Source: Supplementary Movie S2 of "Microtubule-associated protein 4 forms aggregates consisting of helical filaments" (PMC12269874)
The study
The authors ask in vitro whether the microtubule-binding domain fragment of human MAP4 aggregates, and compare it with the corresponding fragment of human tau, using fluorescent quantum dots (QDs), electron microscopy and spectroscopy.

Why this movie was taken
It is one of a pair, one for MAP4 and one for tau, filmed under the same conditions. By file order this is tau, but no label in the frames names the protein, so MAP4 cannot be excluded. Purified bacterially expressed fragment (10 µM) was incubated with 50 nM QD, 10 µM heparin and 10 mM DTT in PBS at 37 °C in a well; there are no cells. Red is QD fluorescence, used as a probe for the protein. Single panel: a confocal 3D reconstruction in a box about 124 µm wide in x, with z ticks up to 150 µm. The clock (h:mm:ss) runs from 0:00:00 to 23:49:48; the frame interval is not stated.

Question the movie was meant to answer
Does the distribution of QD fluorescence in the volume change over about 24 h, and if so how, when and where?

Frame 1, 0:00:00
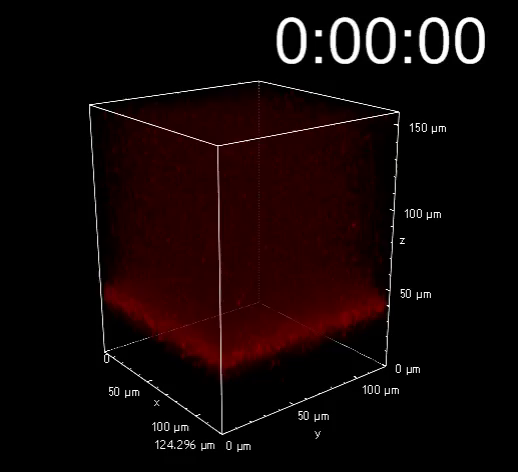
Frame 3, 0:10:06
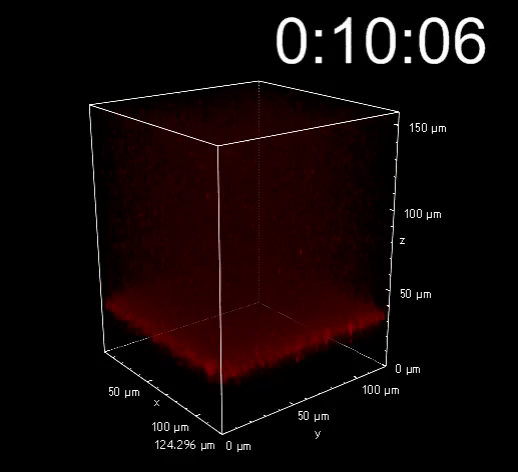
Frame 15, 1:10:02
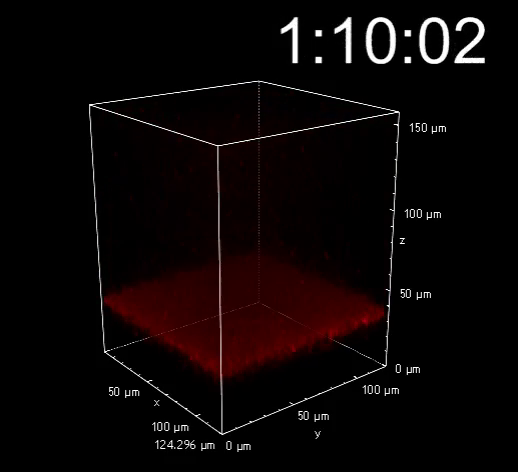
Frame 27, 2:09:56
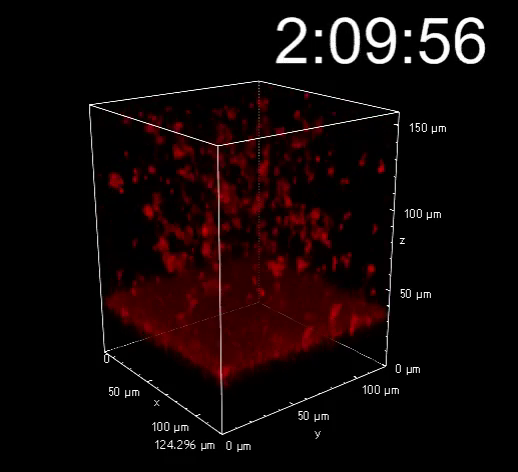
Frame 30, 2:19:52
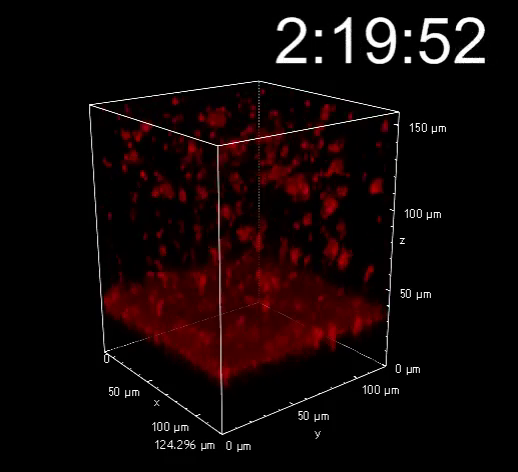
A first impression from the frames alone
QD haze is lost with no visible lag, long before any clump can be resolved. Seen: the haze is already dimmer at 0:10, dimmer again at 0:40 and nearly gone by 1:10, at all heights together, while the floor layer stays visible. Specks strengthen only from about 1:30. By eye, a loss of about a fifth in ten minutes and more than four fifths by 1:10 is roughly compatible with a single first-order decay. Inference: there may be two steps with different kinetics, an immediate capture or dimming of QDs by small heparin-protein clusters, then a lagged step that makes micrometre clumps. If so, a lag read from visible clumps would miss the first step.

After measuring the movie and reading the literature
Quantum-dot haze fades before clumps; cause untested
In one tau aggregation movie the even glow of the fluorescent probe fades over 70 minutes, before clumps appear at 90–100 minutes, but the 3D display distorts brightness and the paper's own protein-free well also looks black in 3D, so the fading cannot yet be credited to tau.

The tests that would decide this could not be run: mean intensity in the raw stacks, and early time points from wells with dots alone or dots plus heparin. The nearest control in print counts against a protein-specific reading. A well with dots, heparin and DTT but no protein is a black 3D volume with a few spots at 24 h, although its widefield image is still uniform and looks undimmed. Either dispersed dots can be displayed as black, or the haze also fades without protein.

What is seen is clear. In the tau movie the even red haze falls to 0.82 of its start by 10 min, 0.53 by 40 min and 0.13 by 70 min, nearly alike at three heights. Bright specks number zero until 70 min, then 2 at 90, 31 at 100 and 72 at 120 min. Both movies shift focus in the first interval. A shift alone predicts 37.8 against 31.1 observed in tau, and from 10 min onward the haze still falls to 0.19 while the floor peak changes by about 10%.

The second movie, MAP4, supports this only in part. Its haze also falls, but 61% goes in the focus-shift interval, of which the shift explains about 30%. Afterwards haze falls to 0.51 while bright specks already number 3 at 30 min and 6 at 40, and its floor dims too. A fade before specks with stable focus is therefore seen in 1 of 2 movies.

The kinetics cannot be read. Edges of the box, with a short light path, fade faster than the centre, and a simple opacity model with first-order loss fits equally well for true losses between 16% and 72% by 70 min. Neither one exponential nor two steps can be claimed.

Cause is untested. Capture of dots by assemblies below the visible size is reasonable: dots sit on fibrils at 24 h, and the same laboratory wrote that the space between fibrils goes dark. A display threshold acting on a small or protein-independent change is about as likely. Widefield tau is not visibly dimmer at 1 h, which argues against large quenching, though exposure is unknown. The floor does not brighten, which argues against settling.

The paper prints the 0 h and 1 h volumes without comment. Hidden early steps are known for Abeta with dots and for heparin-tau by scattering. What is left as new is the timing of haze loss in one tau movie.

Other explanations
1) Display offset and opacity acting on a small or protein-independent change (warming, DTT, adsorption, drift): about 40%. For: 16–72% true loss fit equally; 0 µM well black in confocal but uniform in widefield; tau slices nearly black at 0 h. Against: tau floor falls much less than haze after the focus shift.

2) Self-quenching of dots in small clusters: about 5–10%. For: reported for CdTe dots driven together by metal ions (PMC5735353); displayed total halves then recovers. Against: widefield not dimmer at 1 h, exposure unknown.

3) Settling, or adsorption to floor or walls: about 5–10%. For: a floor layer from time 0, after centrifugation. Against: the floor does not brighten in the first hour in either movie, no descending clear front. Off-field walls are untested.

4) Focus shift alone: rejected for tau; explains about 30% of the first MAP4 drop.

5) Bleaching or lamp loss: under 5% for tau. Against: floor stable after frame 3. But in MAP4 the floor also dims, 232 to 183 by 70 min, from near saturation, so there it is not excluded.

6) Two separate kinetic steps: not excluded and not required; one growth process crossing the visible size would look the same.

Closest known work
NEAREST: PMC7139405 (opened, passages), same laboratory, unlabelled dots, tau, 3D: dots bind fibrils and the intervening space becomes dark; tau lag probably too short to detect. Same: background depletion as aggregates form. Left as new: its timing in tau, before bright clumps, in one movie.

PMC2794548 (opened, passages): dot-labelled Abeta, 1.5 h imaging lag said to hide two rate limits. Same idea; differs in protein and in evidence (ThT and turbidity, not haze).

PMC3791826 (opened, passages): heparin-induced tau 4RMBD, scattering lag 0–25 min, ThS lag indistinct. Same: a size-limited readout misses early growth. Differs: no dots.

PMC6384891 (opened, passages): no or short tau lag by SD. PMC5735353 (opened, passages): dot aggregation quenches CdTe emission. PMC11508868, PMC12563518 (opened, passages): no timed haze loss in those passages.

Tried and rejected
Single exponential from raw brightness: poor, but the shape is not trustworthy because edge and centre disagree. Focus shift as sole cause: rejected for tau by shifting the frame 1 profile, partial for MAP4. Uniform lamp loss: rejected for tau, not for MAP4. Settling front: not seen. Early growth of speck number in tau: not found, with a detector that works at 100 min. Mass balance from total red: not valid in a render. My earlier statement that no protein-free well exists was wrong: Figs 1C and 2 show one, only at 24 h steps, and it weakens the protein reading. First script failed on an import; supplement images could not be shown.

